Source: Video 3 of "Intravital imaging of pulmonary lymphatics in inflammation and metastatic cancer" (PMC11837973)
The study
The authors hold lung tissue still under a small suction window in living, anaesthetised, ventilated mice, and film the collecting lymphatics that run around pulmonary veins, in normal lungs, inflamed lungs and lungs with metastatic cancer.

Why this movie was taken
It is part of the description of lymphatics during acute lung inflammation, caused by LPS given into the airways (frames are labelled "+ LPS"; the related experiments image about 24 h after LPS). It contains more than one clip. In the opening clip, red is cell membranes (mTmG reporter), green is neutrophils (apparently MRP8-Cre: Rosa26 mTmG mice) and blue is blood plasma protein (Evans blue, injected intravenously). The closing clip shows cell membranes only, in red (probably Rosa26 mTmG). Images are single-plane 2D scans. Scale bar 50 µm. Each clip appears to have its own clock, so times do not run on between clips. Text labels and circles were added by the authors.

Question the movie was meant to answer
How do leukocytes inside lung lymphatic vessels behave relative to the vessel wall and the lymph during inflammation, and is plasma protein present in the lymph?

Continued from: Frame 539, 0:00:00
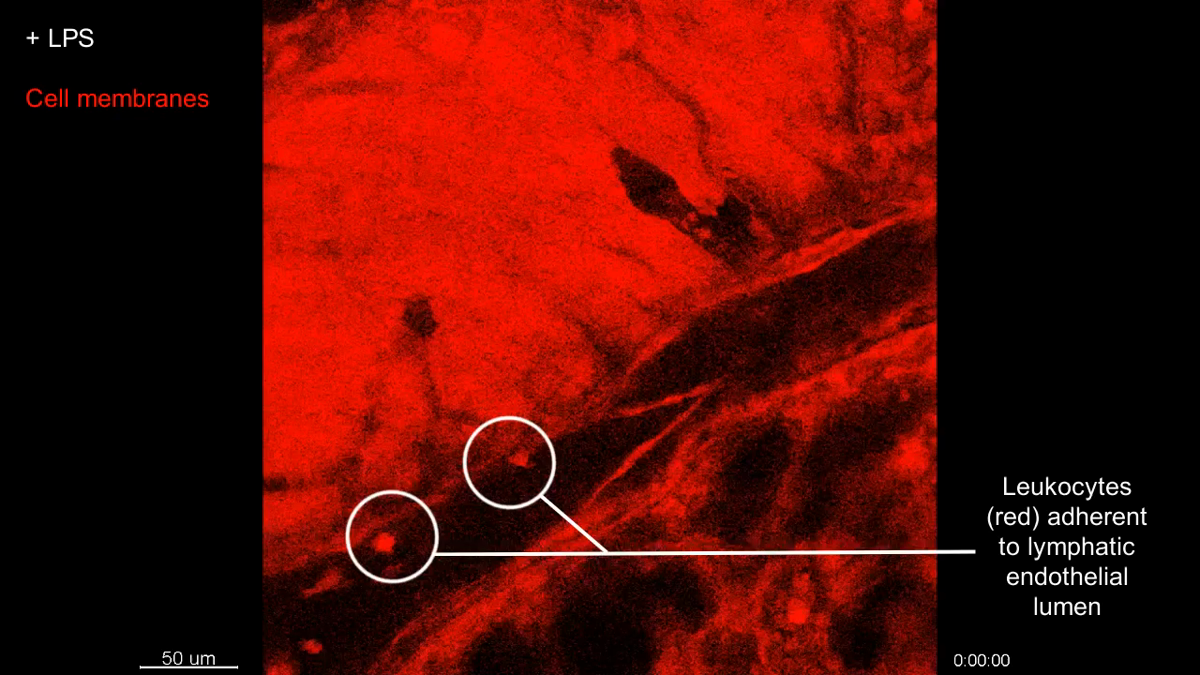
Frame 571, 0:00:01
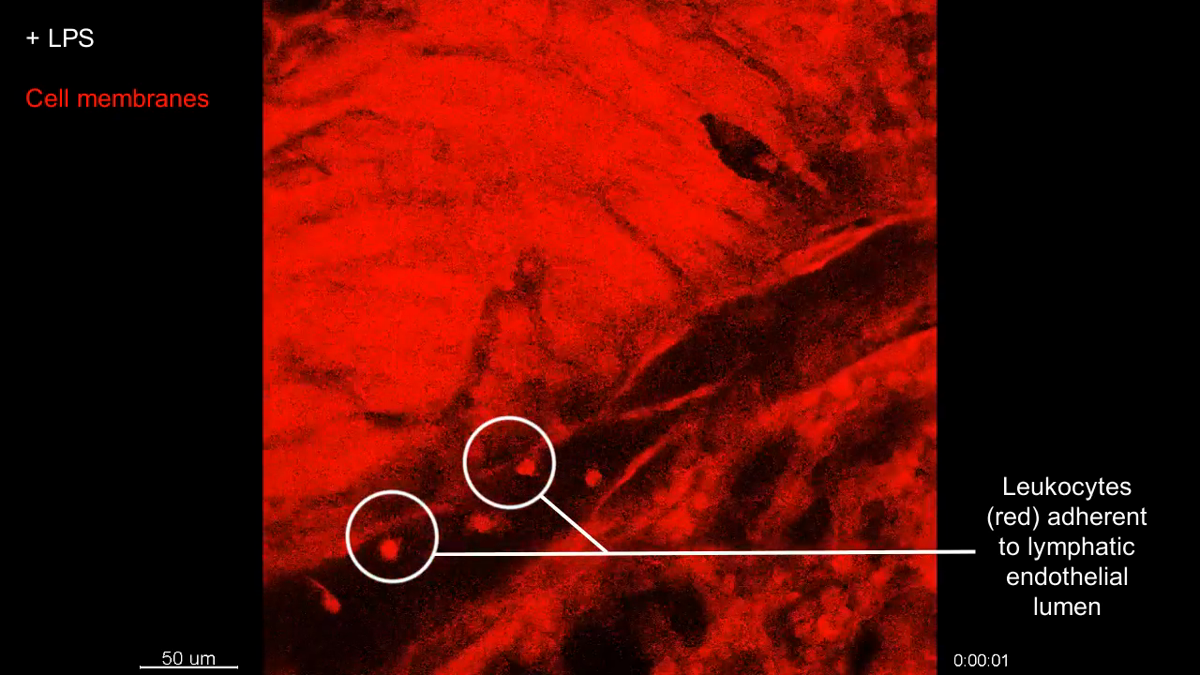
The two marked leukocytes grip the lymphatic endothelium while lymph and the neighbouring vein move around them. Over about 1.4 s each stays within roughly 3-5 µm of its starting place, whereas other membrane-bright cells change position in mid-lumen and one comes to lie at the valve mouth. That contrast supports firm adhesion rather than cells caught in passing, though so short a time cannot show how long it lasts. A teardrop-shaped cell farther upstream behaves differently: trailing a thin tail, it works its way some 20 µm toward the marked pair in about 0.9 s. The tail may be a membrane tether or a trailing uropod, but its attachment is not resolved.

The vein wall slides about 50-60 µm and returns roughly every 0.6 s, or about 100 times a minute. That is a ventilator-like rate, well below the usual heart rate of a mouse, so ventilation is the likely driver. The valve leaflets part as the vein slides out and come together as it returns, so their near-closure was only one phase of this cycle. Ventilation may push lymph back and forth, with the valve favouring forward flow, but net transport is not yet shown.

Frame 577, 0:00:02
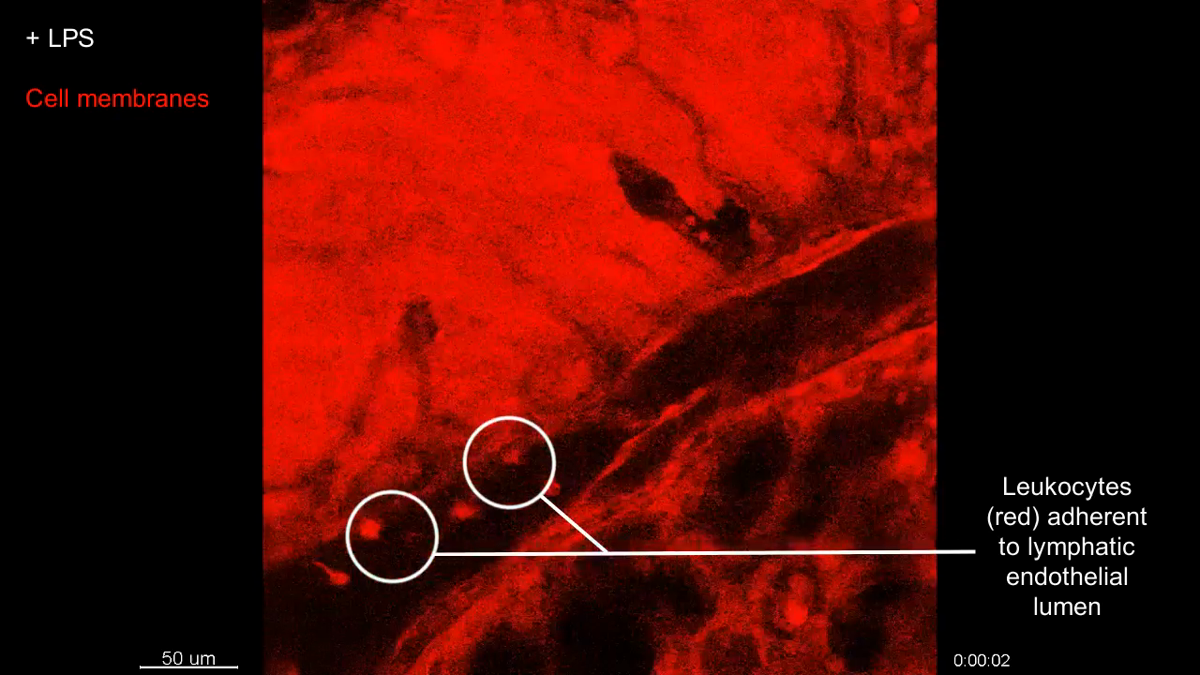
Lymph seems to slip briefly backward and the valve comes together as the vein makes its return stroke, while the two marked leukocytes keep their hold on the endothelium. Early in the interval, the cell at the valve mouth retreats about 20 µm away from the leaflets and another mid-lumen cell about 9 µm the same way, yet the marked pair shift only 1-3 µm. This strengthens the case for adhesion, because neighbouring cells move past them.

Over the same step the leaflets swing from clearly parted to nearly touching, as expected if reversing lymph pushes them shut, probably as ventilation changes pressure around the lymphatic. Leakage outside this plane cannot be excluded.

The marked cells then shift about 7-12 µm in the same general direction as their vein-side wall moves; the teardrop cell is displaced too, its tail still pointing toward that wall. The marked pair are probably riding on the wall rather than detaching. One marked cell dims, more likely leaving focus than leaving the endothelium.

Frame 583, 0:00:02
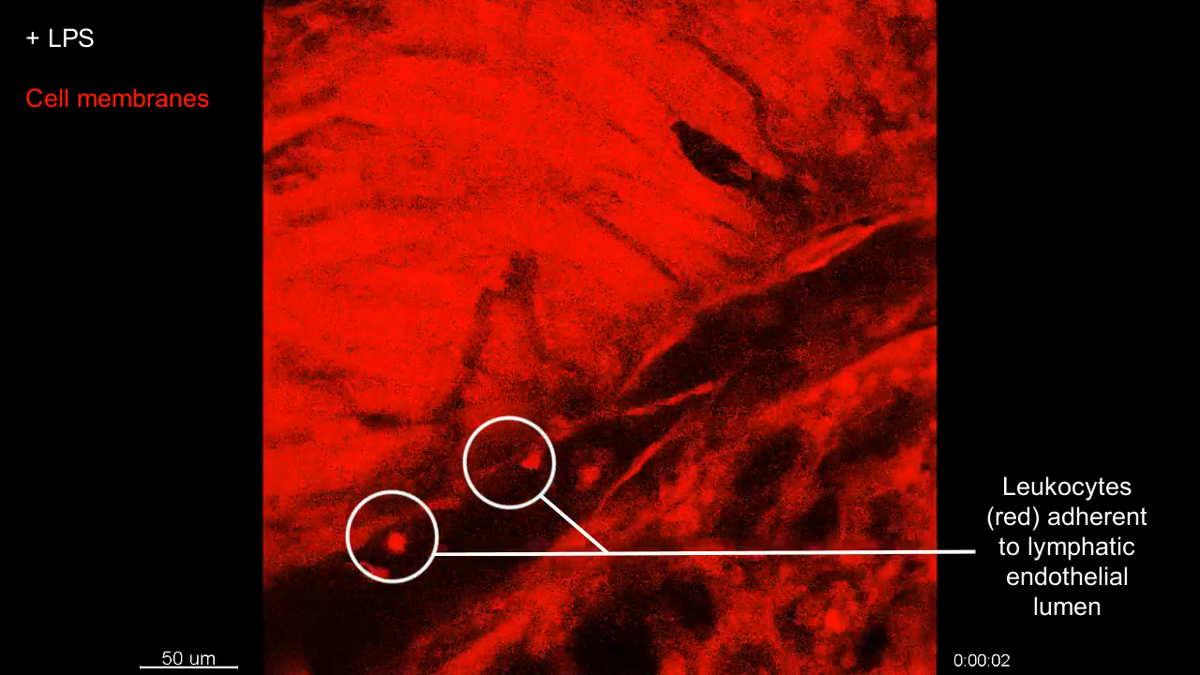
The valve reopens as lymph pressure swings forward again, and a leukocyte is caught between its leaflets, while the two marked cells stay on the endothelium. The leaflets go from nearly touching to clearly parted as the vein begins its outward stroke, before its largest slide, and then remain apart. A pressure change driven by ventilation probably pushes them open, though wall movement pulling on their bases could contribute. At the moment of opening a membrane-bright cell lies by one leaflet tip, and in the next scan it is gone. It may be on its way through, but its exit is not seen here.

As the valve opens, the marked cells shift about 7 and 14 µm toward it. They then move only 1-3 µm while the vein slides a further 40 µm or so, so the lymphatic wall is partly uncoupled from the vein. Meanwhile the tailed cell slides down toward the upstream marked cell and comes to lie beneath it, and another cell appears in the valve mouth. The marked pair's persistence amid this turnover favours adhesion, at least over these two seconds. The previously dim marked cell is bright again, which supports a focus change rather than detachment.

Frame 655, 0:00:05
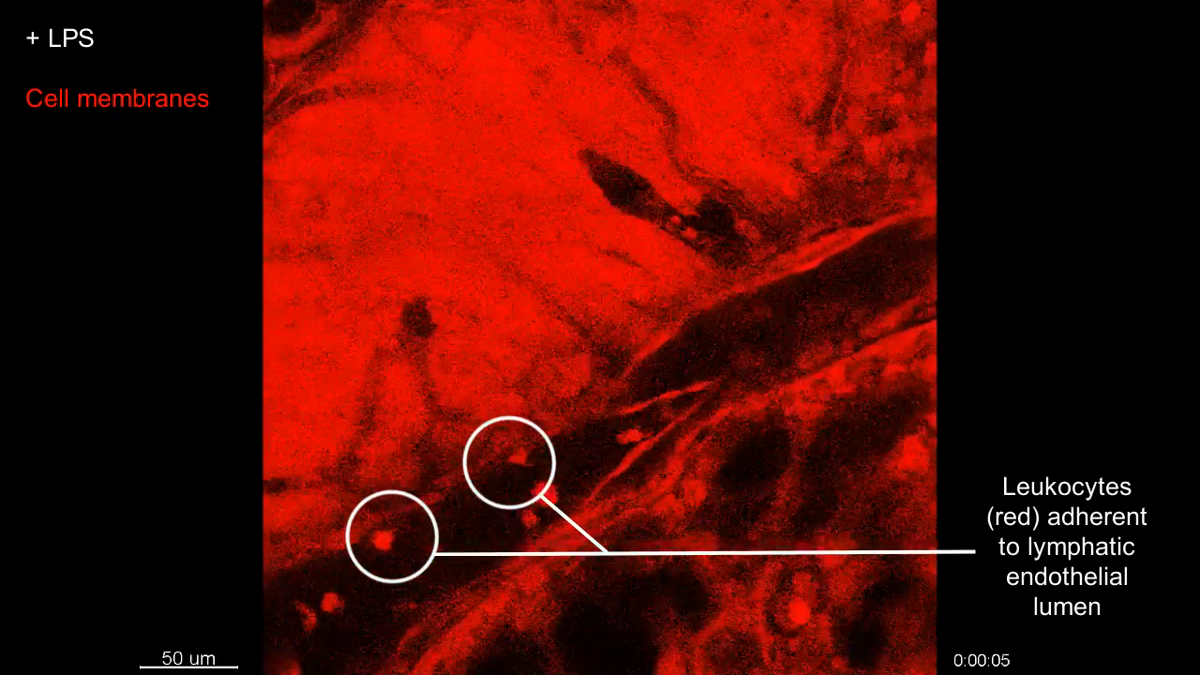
Lymph delivers leukocytes toward and beyond the valve, and one of them creeps along the vein-side wall past both marked cells, which stay bound. The tailed leukocyte squeezes beneath the upstream marked cell, emerges ahead of it, and a similar cell, probably the same, then sits beside the second marked cell for about a second before jumping to the valve mouth. Its net speed, some 30-40 µm/s, is far below the surges of free cells. This stop-and-go contact is the clip's best candidate for rolling or transient tethering, though collisions would look alike. By the end a cell lies between the leaflets.

Faint cells already appear beyond the valve, one near 0:02 and another near 0:04 that moves about 45 µm farther downstream in half a second. Leukocytes therefore do move on past this valve, although these crossings are not seen.

The marked pair shift only about 7 µm while the vein slides 50-60 µm, so they remain arrested as moving neighbours touch and pass them. Integrin binding to endothelial ICAM-1, which supports neutrophil crawling in inflamed cremaster lymphatics (PMC5347029), is plausible but unlabelled. The leaflets part and come together about once every 0.6 s, in step with the vein, as ventilation would produce.

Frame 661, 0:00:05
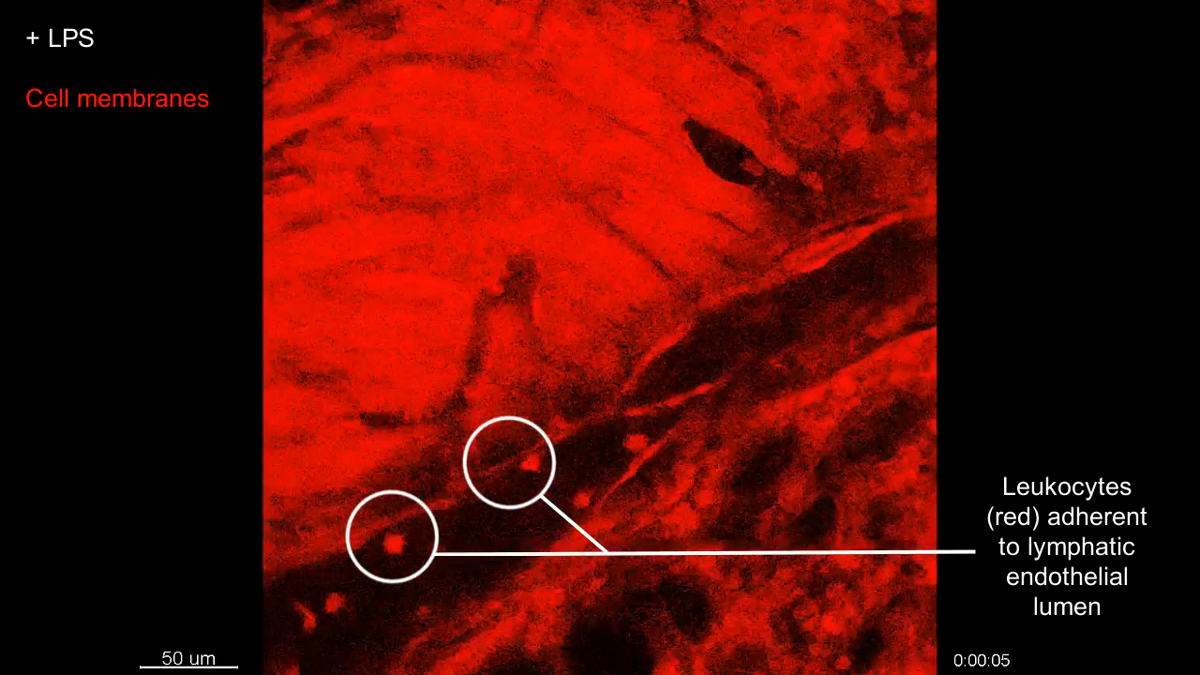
Lymph seems to pulse back and then forward at the valve while the two marked leukocytes keep hold of the endothelium. The free cell between the leaflets has not passed the valve: it first retreats about 17 µm, then returns by a similar distance, all within about a quarter of a second. As it retreats, the leaflet nearer the vein disappears from view and the opposite one thickens near its tip. Reversing lymph may have pressed them together, though a focus shift could look the same. Both then reappear with a gap, fitting renewed forward pressure.

The marked cells move only about 6-7 µm toward the valve, the same direction in which the vein slides about 55 µm, so they probably ride with their wall. The free cell's retreat runs against that motion, so tissue shift cannot explain it. A second free cell near the far wall probably advances about 20 µm as forward motion resumes. This quick reversal fits within a single ventilation-like cycle of about 0.6 s.

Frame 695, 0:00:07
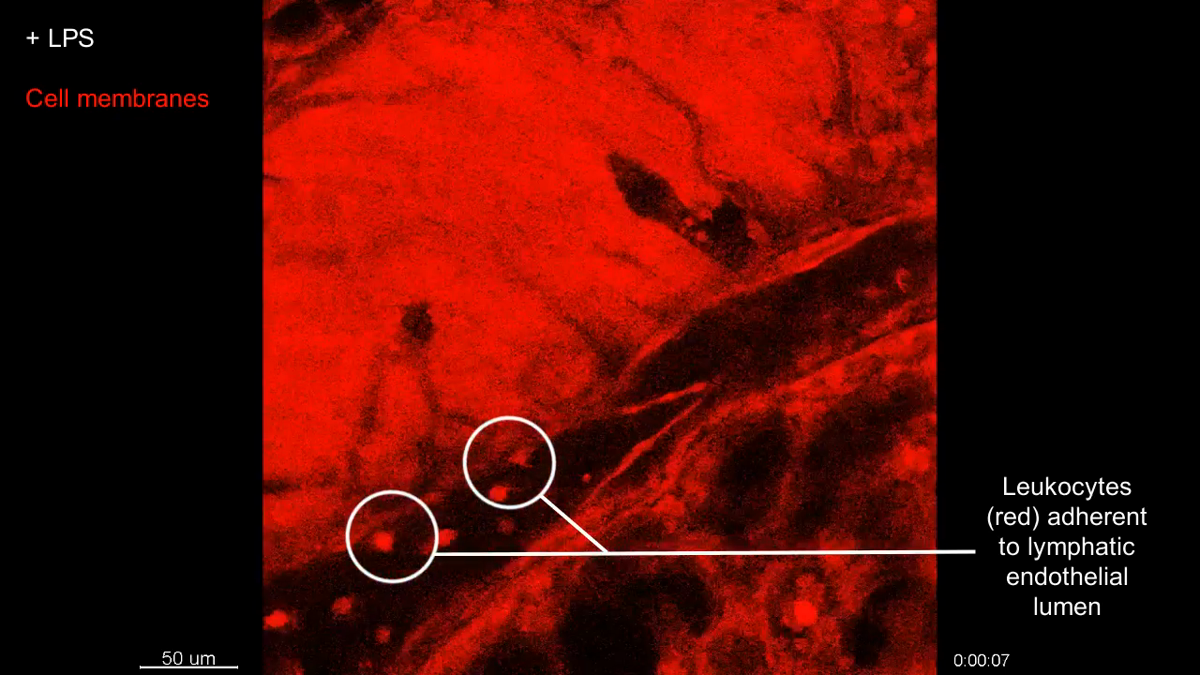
Lymph now carries leukocytes past the valve as it opens, while the two marked cells stay bound. The held-up cell moves up between the leaflets to their tips at about 0:05.9. In the next scan the leaflets are parted and the tips are empty, and by 0:06.2 a bright round cell, probably the same one, lies about 40 µm beyond them (at least 100 µm/s). A fainter cell was already just downstream, and by 0:06.4 two cells lie beyond the valve. One then moves farther along the downstream lumen and is near the edge of view by 0:06.7. The instant of crossing falls between scans, so identity is likely rather than certain.

Several other leukocytes then appear in mid-lumen between and beside the marked pair, suggesting continued delivery from upstream. The marked cells shift only about 5-7 µm, and the one nearer the valve dims, probably by leaving focus. Their persistence amid this turnover further supports firm adhesion.

The vein slides some 50 µm and returns about every 0.6 s, the rhythm of ventilation. The leaflets part on its outward stroke and draw together on its return, consistent with a valve opening and closing on each pressure swing.

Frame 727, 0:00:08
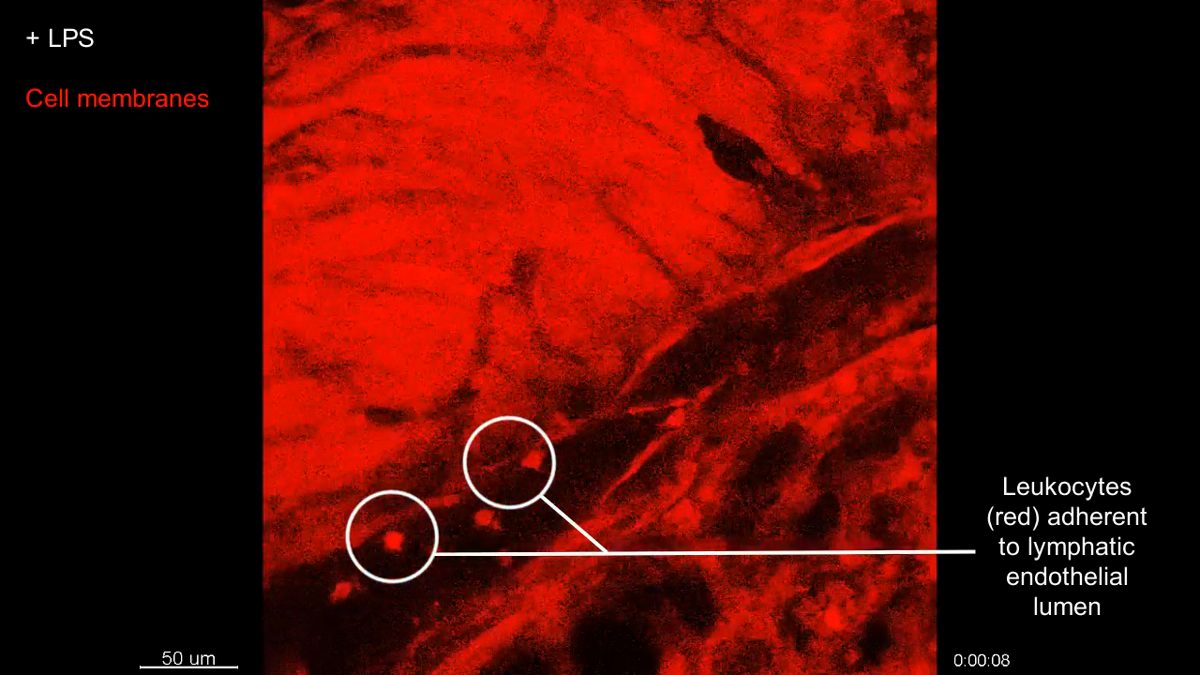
Lymph delivers another leukocyte into the valve, in surges rather than a steady stream, while the two marked cells stay on the endothelium. Cells shuffle forward and back near the valve mouth as the leaflets draw together, part and narrow again. One then appears between the leaflet tips. If it is the cell just seen at the mouth, it jumped about 50 µm in a quarter of a second or less (roughly 200-270 µm/s), fitting a forward pulse through an opening valve. Its exit is not seen.

The marked pair end only about 5 µm from where they began while free neighbours come and go. The dimmed one brightens almost at once, supporting focus loss rather than detachment. Firm adhesion therefore now spans about eight seconds.

The vein slides some 50 µm and returns twice, then slides again, keeping to the same cycle of about 0.6 s that suggests ventilation. The leaflets broadly follow it, parting on the outward stroke and narrowing on the return, so the same pressure swing probably drives both the lymph pulses and the valve. The vein's movement may simply accompany that swing rather than cause it.

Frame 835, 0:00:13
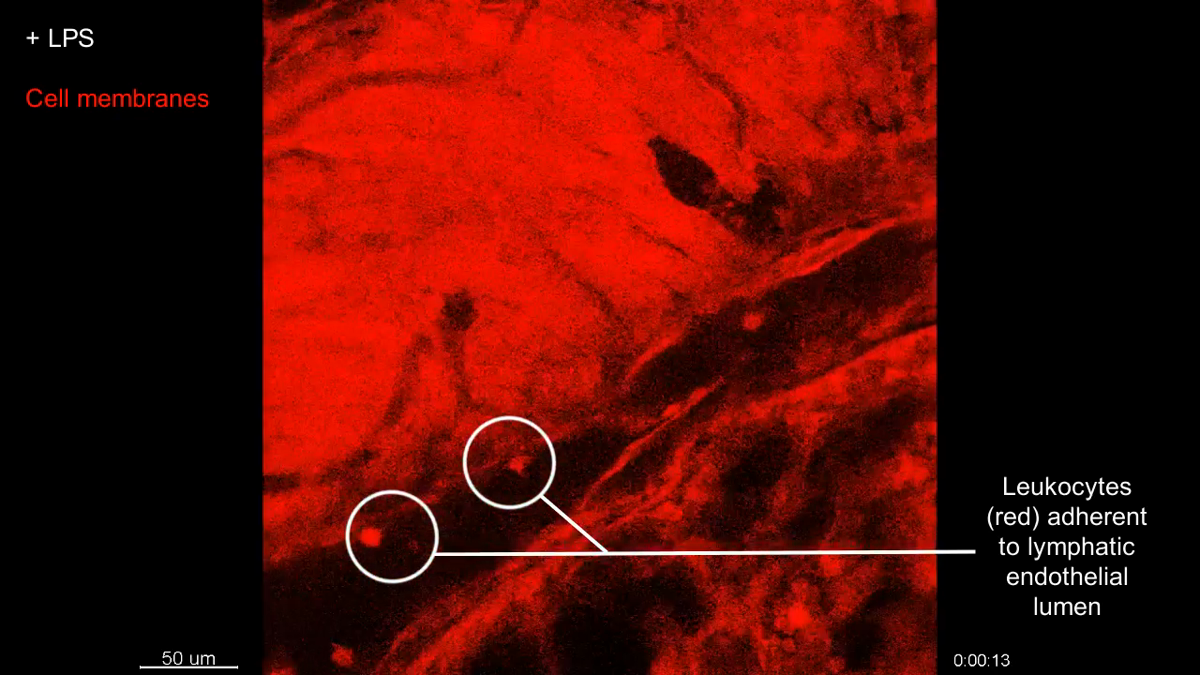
Lymph carries two leukocytes through the valve in quick jumps while the marked pair stay bound, clear evidence of net forward transport. The cell between the leaflet tips is about 45 µm beyond them within 0.2 s (about 250 µm/s) and then drifts on downstream. Near 0:11 a second cell in the valve mouth falls back, then lies some 80 µm farther on, past the parted leaflets, within another 0.2 s (over 400 µm/s if it is one cell), as the vein moves outward. The opening and the before-and-after positions are seen; the passage between them falls between scans.

Beyond the valve this cell moves as a ratchet. With each cycle of about 0.6 s it steps forward roughly 10-20 µm, then stalls or slips back up to about 9 µm, gaining some 30 µm/s overall. Wide lumen explains its slowing after the narrow valve, while the small slips suggest that reverse flow is limited but not abolished.

The marked cells end about 7-11 µm upstream, moving with the vein, so they are probably riding on their wall. Adhesion now spans about 13 seconds while free neighbours change places. The leaflet nearer the vein fades on many return strokes, so whether the valve seals behind each cell is unclear.

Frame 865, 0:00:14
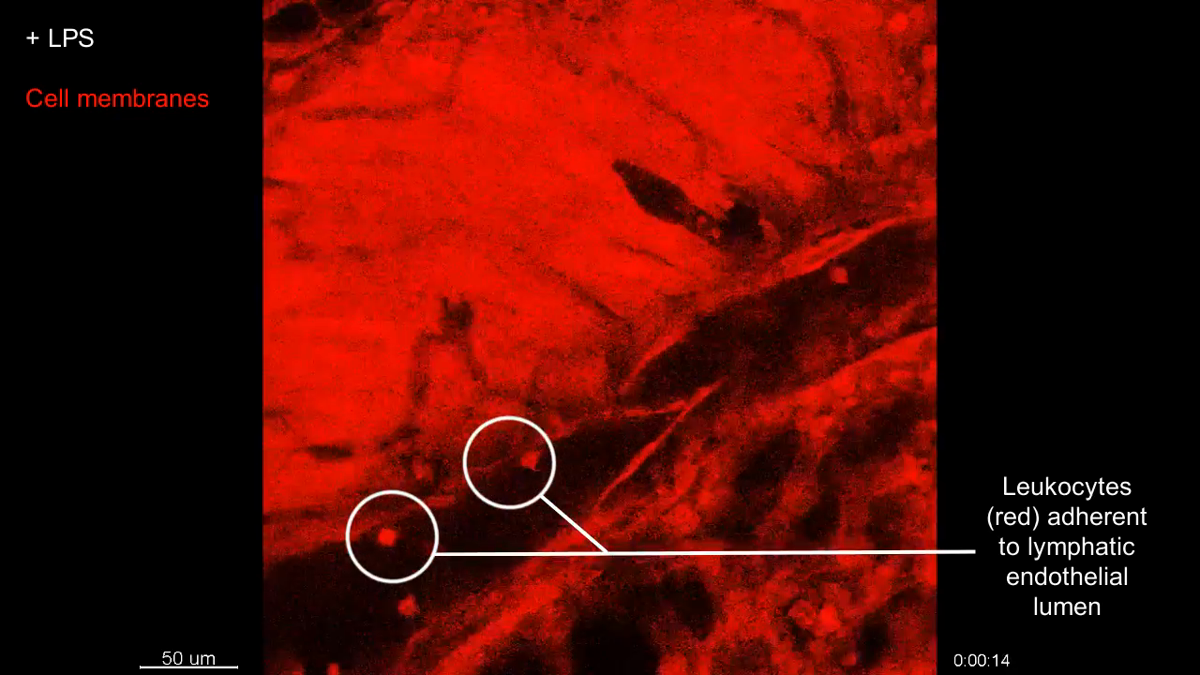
Lymph moves free leukocytes downstream on both sides of the valve in surges, while the marked pair stay bound. The cell beyond the valve advances about 50 µm overall in roughly 1.3 s, but not steadily: it jumps, stalls with a slight backslip of about 3 µm, and jumps again near 20 µm. As the vein then recoils, the cell slips back about 15 µm and regains that ground in the next scan. An upstream cell near the far wall gains some 43 µm, mostly in separate steps.

Forward jumps come with the vein's outward stroke and the slips come with its return, on the same cycle of about 0.6 s. Ventilation therefore probably drives lymph both ways, and forward steps simply exceed backward ones. The leaflets draw together on the return, which should limit reflux from below, but the vein-side leaflet fades at times and complete closure is not shown.

The marked cells shift 7-11 µm toward the valve at the start, undoing their last displacement, then keep rocking by only a few micrometres despite the vein's 50 µm slides. That supports a wall shift rather than rolling, and extends firm adhesion to about 14 s.

